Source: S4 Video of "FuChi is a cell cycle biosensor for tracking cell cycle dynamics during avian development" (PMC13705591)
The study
The authors made a transgenic chicken line, FuChi, carrying a three-part fluorescent cell cycle reporter, H1.0-Fucci(CA)2, and use it to examine the cell cycle state of cells in cultures, fixed tissues and living embryos.

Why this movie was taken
It is part of the description of reporter activity in normal, untreated embryos. One FuChi embryo, cultured ventral side up on filter paper at 37 °C, is filmed from stage HH4 with a stereo zoom microscope. Left panel: mCherry-hCDT1 (magenta) and mVenus-hGMNN (green). By design, magenta alone means G1, green alone means S, and both together (whitish) means G2/M. Right panel: the same view with H1.0-mCerulean (cyan), a histone label for nuclei at all cell cycle stages. According to the paper, Hensen's node, the forming notochord and extraembryonic regions are in view; none is labelled in the frames supplied. One image every 15 min; the printed clock runs from 0 to 1125 min. Scale bar 500 µm.

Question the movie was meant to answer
How are cell cycle states distributed across the regions of the early embryo, and does this change as it develops?

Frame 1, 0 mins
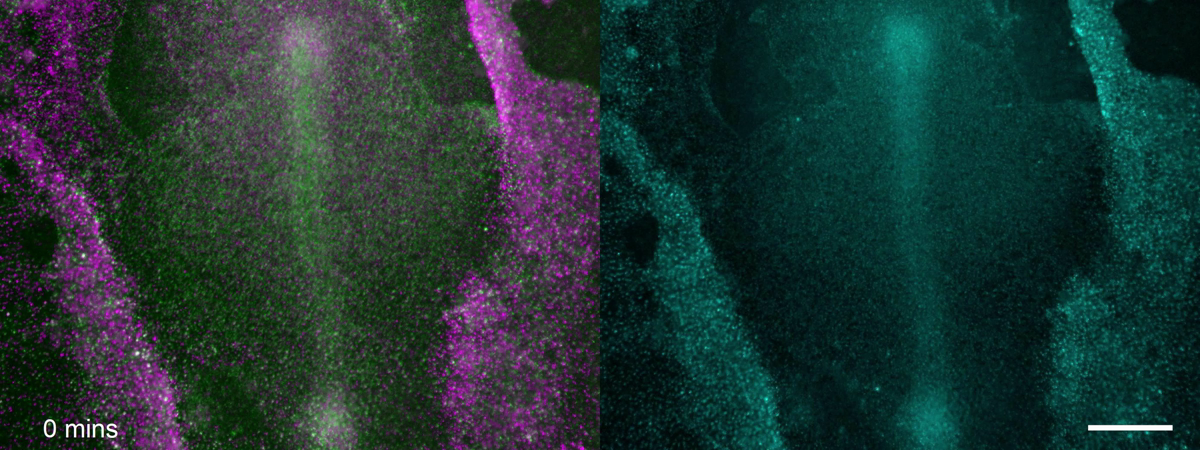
This is a chick embryo at gastrulation: epiblast cells move into the primitive streak, leave the epithelium and spread beneath it as mesoderm and endoderm, while Hensen's node at the streak's anterior tip will supply the notochord. Surrounding extraembryonic tissue supports growth on the yolk. Gastrulation has to build tissue and move it at once, so the movie asks whether regions differ in cell cycle state and whether this changes. The reporter reads protein destruction: CUL4-Ddb1 removes the CDT1 probe in S, while APC/C removes the geminin probe from late mitosis through G1.

The streak is already long, a midline ridge where H1.0 signal is strongest, consistent with crowded or stacked nuclei. The pellucid area widens toward the end I take as anterior, making the dense swelling there probably the node and the opposite swelling the posterior streak.

Cell cycle states already differ by region. Many extraembryonic cells, especially in the flanking bands, carry CDT1 alone, indicating G1. The embryo proper is richer in geminin, interspersed with CDT1, suggesting a cycling, unsynchronised population with many cells in S. Both probes coincide at the two swellings, which could mean G2/M, but G1 and S nuclei overlapping in depth would look the same here.

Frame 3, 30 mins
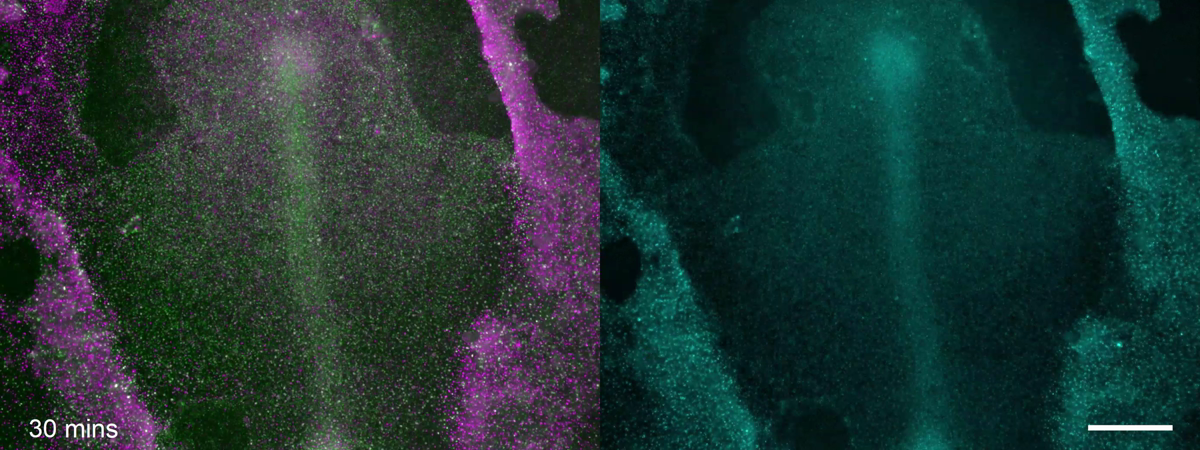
The embryo mainly spreads over this half hour, and its cell cycle pattern stays put. The flanking extraembryonic bands move apart across the pellucid area, and the node and posterior streak shift posteriorly, the posterior end going further. Nearly all of this happens in the first 15 minutes, then the tissue almost stops. Growth or gastrulation movements would be unlikely to stop so abruptly, so I suspect the blastoderm is relaxing or being stretched as it settles in culture, although a refocus could contribute to the apparent enlargement.

More discrete nuclei carrying both probes stand out in the pellucid area, but focus also sharpened, so I would not read this as a wave of entry into G2/M. The bands remain rich in CDT1, the streak midline in geminin, and the node and surrounding tissue stay mixed. That persistence is expected: half an hour is probably only a small part of a cycle, and unsynchronised cells replace one another in each phase.

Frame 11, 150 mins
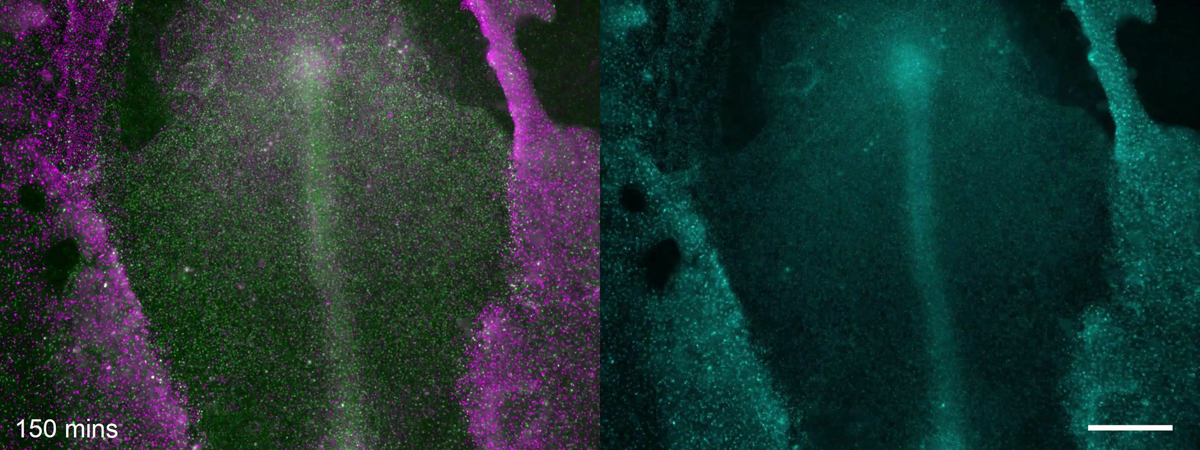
Mesoderm is probably spreading forward from the streak while the midline condenses. On one side of the node, the front of a cell sheet advances anteriorly by roughly 150–200 µm, within the 0.5–2 µm per minute at which chick mesoderm progresses (PMC12578438). This fits the migrating mesodermal wings known at this stage and supports my choice of anterior, though spreading endoderm could contribute in this ventral view. On the other side the front's lowest point advances only about 60 µm, and the space beside the node narrows mainly because extraembryonic tissue moves in toward it.

Meanwhile the broad, hazy streak becomes a sharper ridge of H1.0-labelled nuclei, narrowing by about a fifth, and the node grows more compact. The whole field also contracts by about 8% across and 5% along the axis, undoing the earlier stretch, so tissue recoil explains part of this. The streak narrows more than its surroundings, so convergence and ingression probably add to it, though better focus may exaggerate the change. One extraembryonic band moves inward by about 200 µm while the opposite band barely moves, so there is tissue drift as well.

The flanking bands remain rich in CDT1, and the lateral pellucid area in geminin, so moving cells have not visibly left the cycle together. The posterior streak shows more overlap of both probes, suggesting G2/M or simply denser stacking.

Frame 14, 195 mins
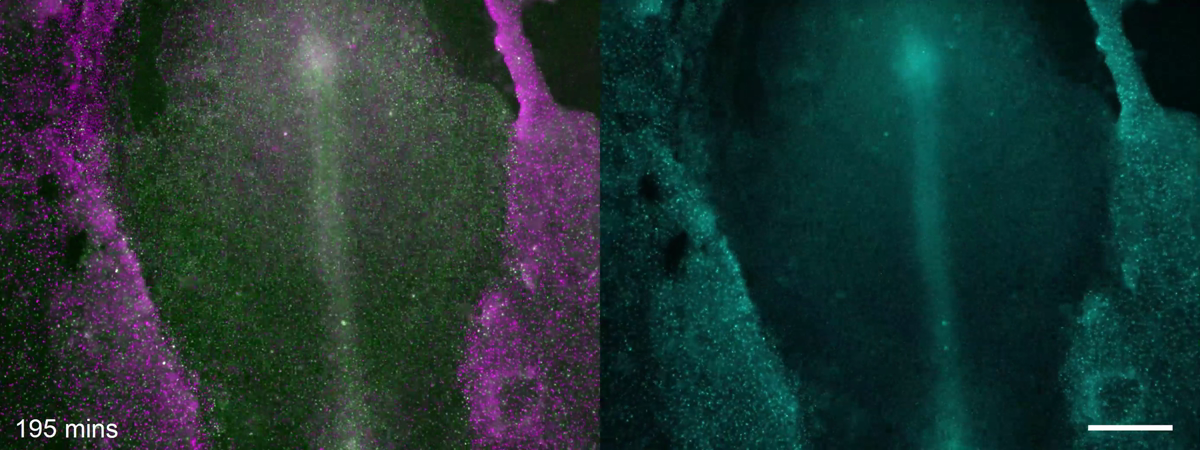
The probable mesodermal sheet keeps spreading forward, but much of its movement is now shared with the tissue around it. Its front on both sides of the node advances by roughly 130–190 µm in 45 minutes, while the field as a whole flows anteriorly by about 80 µm and the bands by 60–110 µm. The node moves forward only about 30 µm. Subtracting the shared flow leaves roughly 1–2.5 µm per minute for the front itself, close to the 0.5–2 µm per minute measured for chick mesoderm (PMC12578438), although spreading endoderm is still possible.

The streak persists as a narrow ridge under a compact node, so the condensation seen earlier was not just a moment of better focus. Its anterior half hardly changes phase balance: CDT1 is at most slightly stronger against geminin than before. More cells reaching G2/M, or G1 cells accumulating above or below S-phase cells, would both look like this, and unresolved nuclei cannot separate them.

The pellucid area around the node has more CDT1 than the geminin-rich posterior flanks, suggesting a regional difference in cycle state. The extraembryonic bands stay CDT1-rich, with geminin-positive nuclei scattered through their interior, so part of that tissue is still cycling. One band again drifts inward, and gaps in its tissue shrink, perhaps through tension or local spreading.

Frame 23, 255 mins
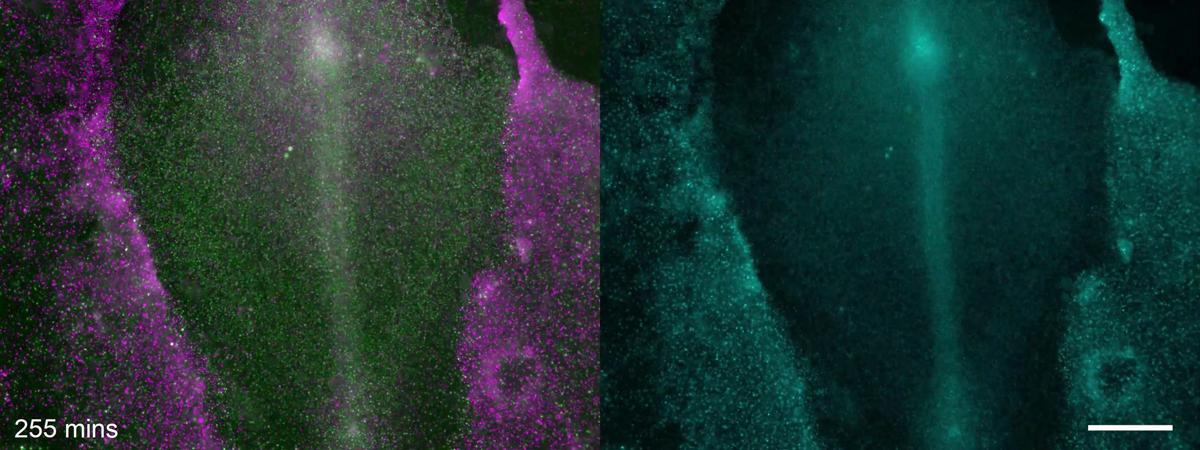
The embryo's cell sheets keep extending forward, and the remaining spaces beside Hensen's node, whose position a label (Hn) now confirms, narrow further. On the side where it can still be followed well, the front advances by roughly 180–210 µm this hour. The neighbouring extraembryonic tissue also travels anteriorly, by about 105–190 µm, so a large part of the front's advance is shared tissue flow rather than migration alone. The node follows by only about 80 µm and so begins to lag behind its flanks. Mesoderm probably contributes to the front, with spreading endoderm still possible.

Both bands also creep toward the midline, and the field narrows by about 3% without clear lengthening, as expected if tissue is converging or being drawn inward. In one band, two gaps drift inward and anteriorly and have nearly closed. Gradual closure fits spreading or tension drawing the edges together; the cells there remain largely CDT1-positive, so a burst of S-phase entry is not evident.

The regional pattern otherwise holds: CDT1 and geminin stay mixed around the node and along the anterior streak, while the posterior flanks remain geminin-rich. The mixed anterior state has therefore lasted another hour, suggesting a stable regional balance of phases, though overlapping nuclei still prevent calling it G2/M.

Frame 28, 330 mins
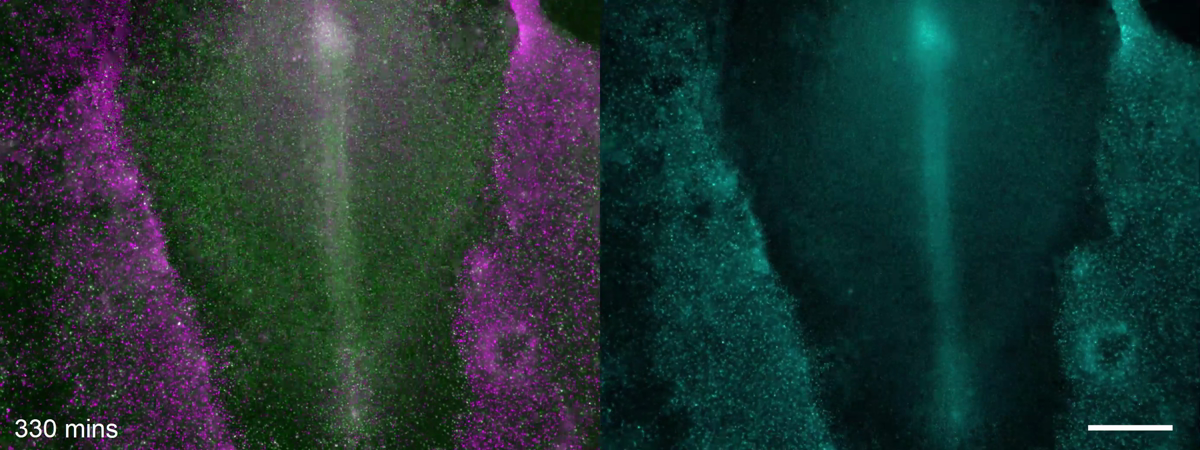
The posterior embryo and its flanking extraembryonic tissue keep flowing anteriorly, and Hensen's node lags behind its flanks. Features in the two bands advance by roughly 105–135 and 130–200 µm over 75 minutes, the posterior streak by about 100 µm, and the node by about 80–90 µm. The streak therefore changes little in length, but the node slips posteriorly relative to the tissue beside it. That could be an early hint of node regression, known to follow full streak extension, but uneven stretching in culture could look the same. The spaces beside the node have largely closed or left view, so the mesodermal front can no longer be followed well.

Both bands also creep inward, one by about 60–100 µm and the other by about 20–45 µm, so the pellucid area keeps narrowing. As the axis barely lengthens at the same time, this looks more like tissue being drawn toward the midline than convergent extension. The two gaps in one band are now only faint patches.

The phase pattern holds: CDT1 and geminin mixed around the node and anterior streak, geminin-rich posterior flanks, CDT1-rich extraembryonic bands. As tissue moves, these differences persist, with no visible synchronous switch.

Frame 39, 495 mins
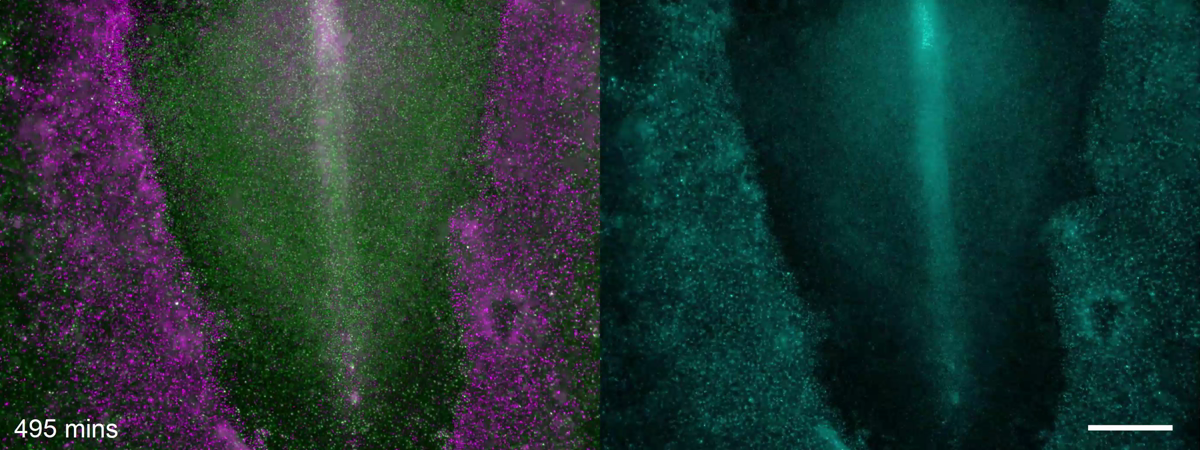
Hensen's node stops moving forward, turns back, and is probably starting to lay down the notochord. Its advance ends by about 360–450 minutes, and by 495 it has slipped back by a few tens of micrometres, while the posterior streak still advances about 100 µm and the flanking bands about 170 and 210 µm. This reversal against forward-flowing neighbours strengthens the case for node regression, though uneven tissue flow remains possible. Over the same interval the rounded node gradually becomes a narrow midline rod, very rich in H1.0 signal, that runs forward out of view.

Nuclei also redistribute along the axis. H1.0 signal spreads beside the node and anterior streak, and the posterior pellucid area darkens near the bands. Mesoderm leaving the streak and collecting anteriorly could explain this, as could thinning or a tilt in focus.

The rod carries both probes with a stronger CDT1 contribution than before, so early notochord cells may be accumulating in G1, although stacked nuclei prevent certainty. The tissue immediately beside it is still mixed, while the pellucid area farther out and behind is geminin-rich and the bands are CDT1-rich. The regional contrast thus outlasts these movements.

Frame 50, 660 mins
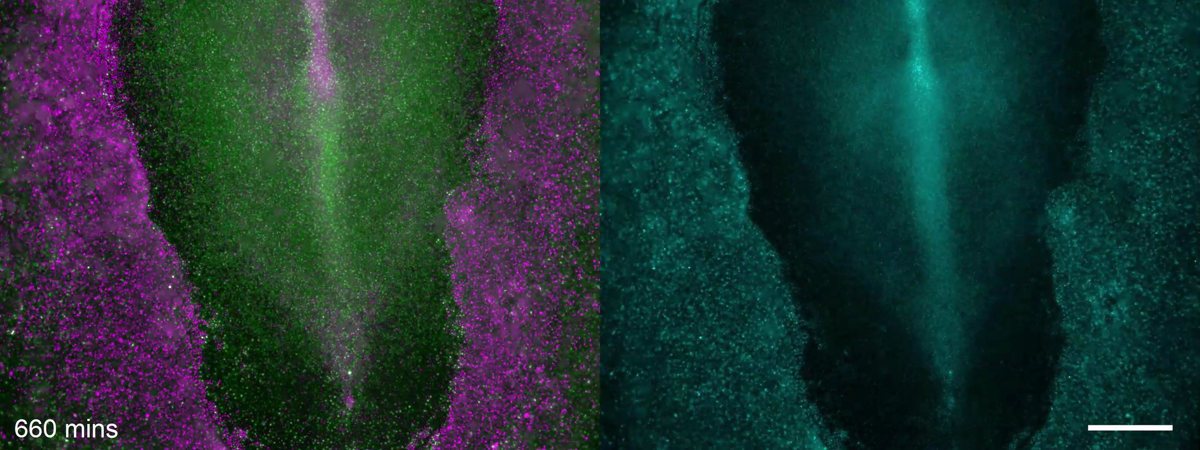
Hensen's node is now clearly regressing and leaving notochord behind it. Its posterior edge moves back steadily by about 200 µm (just over 1 µm per minute), while the posterior streak tip stays nearly still and the flanking tissue flows forward far less than before. The streak therefore shortens, and the midline rod lengthens ahead of the node. The earlier alternative of uneven tissue flow is now much weaker.

Along this axis, cycle states separate. The node and rod become strongly CDT1-rich, consistent with cells accumulating in G1, probably as notochord precursors slow or leave the cycle; in mouse the ventral node is largely quiescent (PMC8812687). The streak just behind, previously mixed, becomes geminin-rich, and the tissue beside the node shifts the same way, suggesting that these cells continue cycling with many in S. The boundary at the node's rear travels with it, so it probably reflects tissue identity more than an embryo-wide switch.

In the extraembryonic bands the last gap closes early. Geminin-positive nuclei inside both bands become fewer, by roughly 40%, but stay frequent along the inner rim, so the band interiors are probably accumulating G1 cells. Next to the bands, the pellucid margin loses signal, probably as tissue thins or cells move medially.

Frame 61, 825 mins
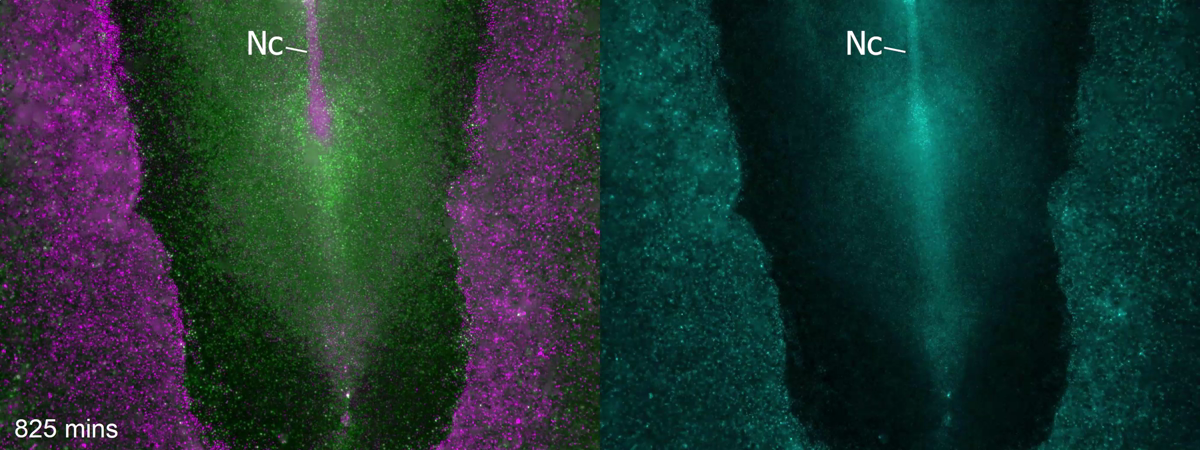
Hensen's node keeps regressing and trails a longer, thinner notochord, now labelled (Nc). Its rear edge retreats steadily by about 240 µm (about 1.5 µm per minute), slightly faster than before. The posterior streak tip, nearly still earlier, also moves back by roughly 120–140 µm while the flanking bands do not follow. The embryonic axis is therefore extending posteriorly, and the streak shortens by only about half the distance the node travels.

CDT1 remains dominant to the node's rear edge and along the notochord. As the rod thins, G1-phase cells predominate more clearly, so slowed cycling or cycle exit remains likely, although individual cells cannot be followed.

Geminin-rich tissue now also flanks the retreating node, where CDT1 and geminin were mixed before, and H1.0 signal concentrates there. This probably marks crowded, cycling epiblast or neural plate and emerging mesoderm, with many cells in S. Relative to H1.0, geminin is no higher here than in the pellucid area farther out, so crowding explains much of the brightness. The posterior streak stays mixed. The CDT1-rich bands keep losing geminin-positive nuclei from their interior, though not from their inner rim. The dim pellucid margin widens, consistent with thinning or medial cell movement.

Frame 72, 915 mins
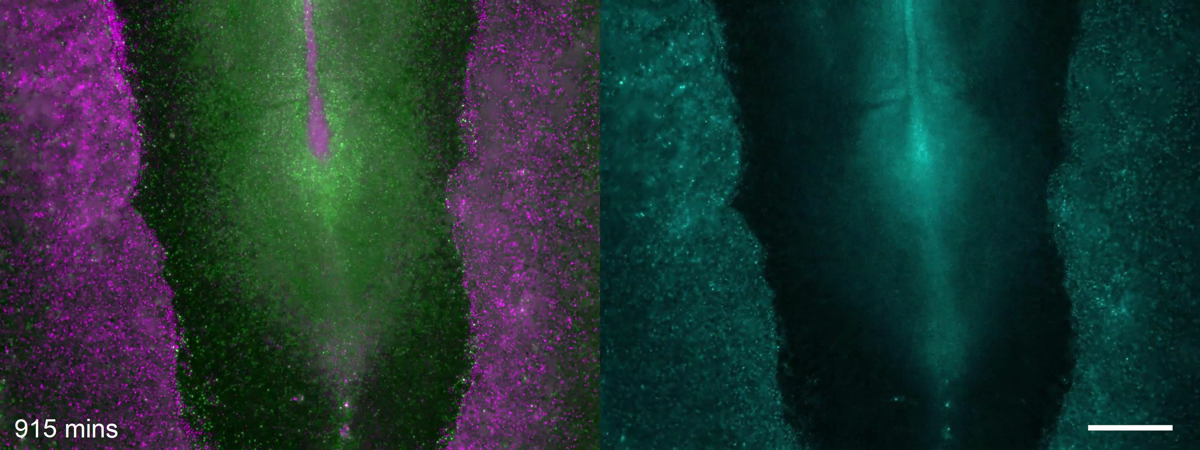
Hensen's node keeps regressing and paying out notochord, slightly more slowly: its rear edge retreats about 100 µm in 90 minutes (roughly 1.1 µm per minute). The posterior streak tip moves back about 60–70 µm while the flanking bands stay almost still, so the axis elongates with little further shortening of the streak. The notochord remains CDT1-dominant as it lengthens, and geminin-rich cells still surround the node, so the phase boundary again travels with it.

H1.0 signal gathers into a rounder patch around the node as the streak ridge behind it fades. This could reflect the streak thinning as cells leave it while cycling progenitors stay crowded near the node, although focus also softens slightly.

A transverse crease gradually appears beside the notochord, about 300 µm anterior to the node's rear edge, clear on one side and fainter on the other. It stays put as the node retreats, so it lies in tissue left behind. It may be an early somite cleft, but a fold in the endoderm or neural plate is equally possible.

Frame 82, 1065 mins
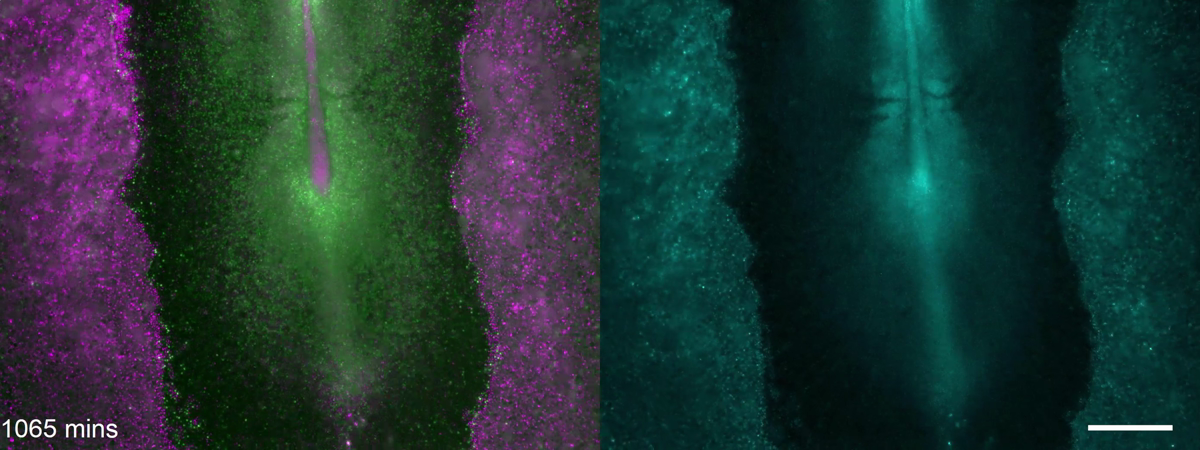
The embryo is probably starting to segment. The crease seen earlier sharpens on both sides of the notochord, and near the end of the interval a second cleft appears roughly 100 µm behind it, distinct on one side from about 1035 minutes and at most faint on the other. Repeated clefts at this spacing fit an early somite forming from paraxial mesoderm and make an incidental fold less likely, though a second cleft seen clearly on only one side is thin evidence.

Hensen's node meanwhile regresses another 190–210 µm (about 1.3 µm per minute), with the posterior streak following by a similar or slightly smaller distance. The field now lengthens along the axis by about 9% while its width hardly changes, so this is real axis extension. H1.0 signal strengthens in columns flanking the anterior notochord, probably as neural plate or paraxial cells crowd toward the midline.

The notochord stays CDT1-dominant and geminin-rich cells still surround the node, while tissue beside the older notochord looks more mixed. Cells probably change phase balance as they mature after the node passes, although overlapping layers could mimic this. The CDT1-rich bands part posteriorly, widening the pellucid area.

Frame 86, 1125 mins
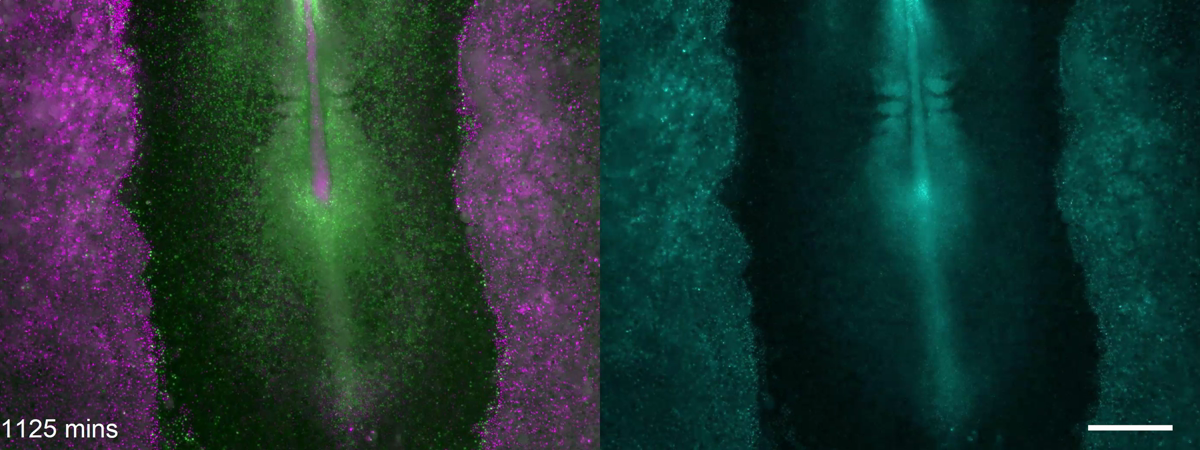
The paraxial mesoderm is now segmenting: the second cleft deepens and becomes clear on both sides of the notochord, setting off rounded blocks about 100 µm apart along the axis. This repetition makes early somites the best reading and a fold unlikely. The clefts sharpen gradually over the hour, as expected if cells at each boundary epithelialise and separate. The somites show no obvious cell cycle switch; their geminin and CDT1 signals stay mixed, much as in the unsegmented tissue behind them.

Hensen's node retreats another 50–65 µm (about 1 µm per minute), still extending a thin, CDT1-rich notochord from a geminin-rich surround. H1.0 signal strengthens beside the anterior notochord, consistent with the neural plate thickening or converging.

The interiors of the extraembryonic bands now hold almost no distinct geminin-positive nuclei, but cells along their inner rim still carry geminin, so the rim probably keeps cycling. Across the movie, phase balance therefore follows tissue identity and maturation: a probable G1 notochord forms amid cycling tissue, and the band interiors drift toward G1, without an embryo-wide switch.

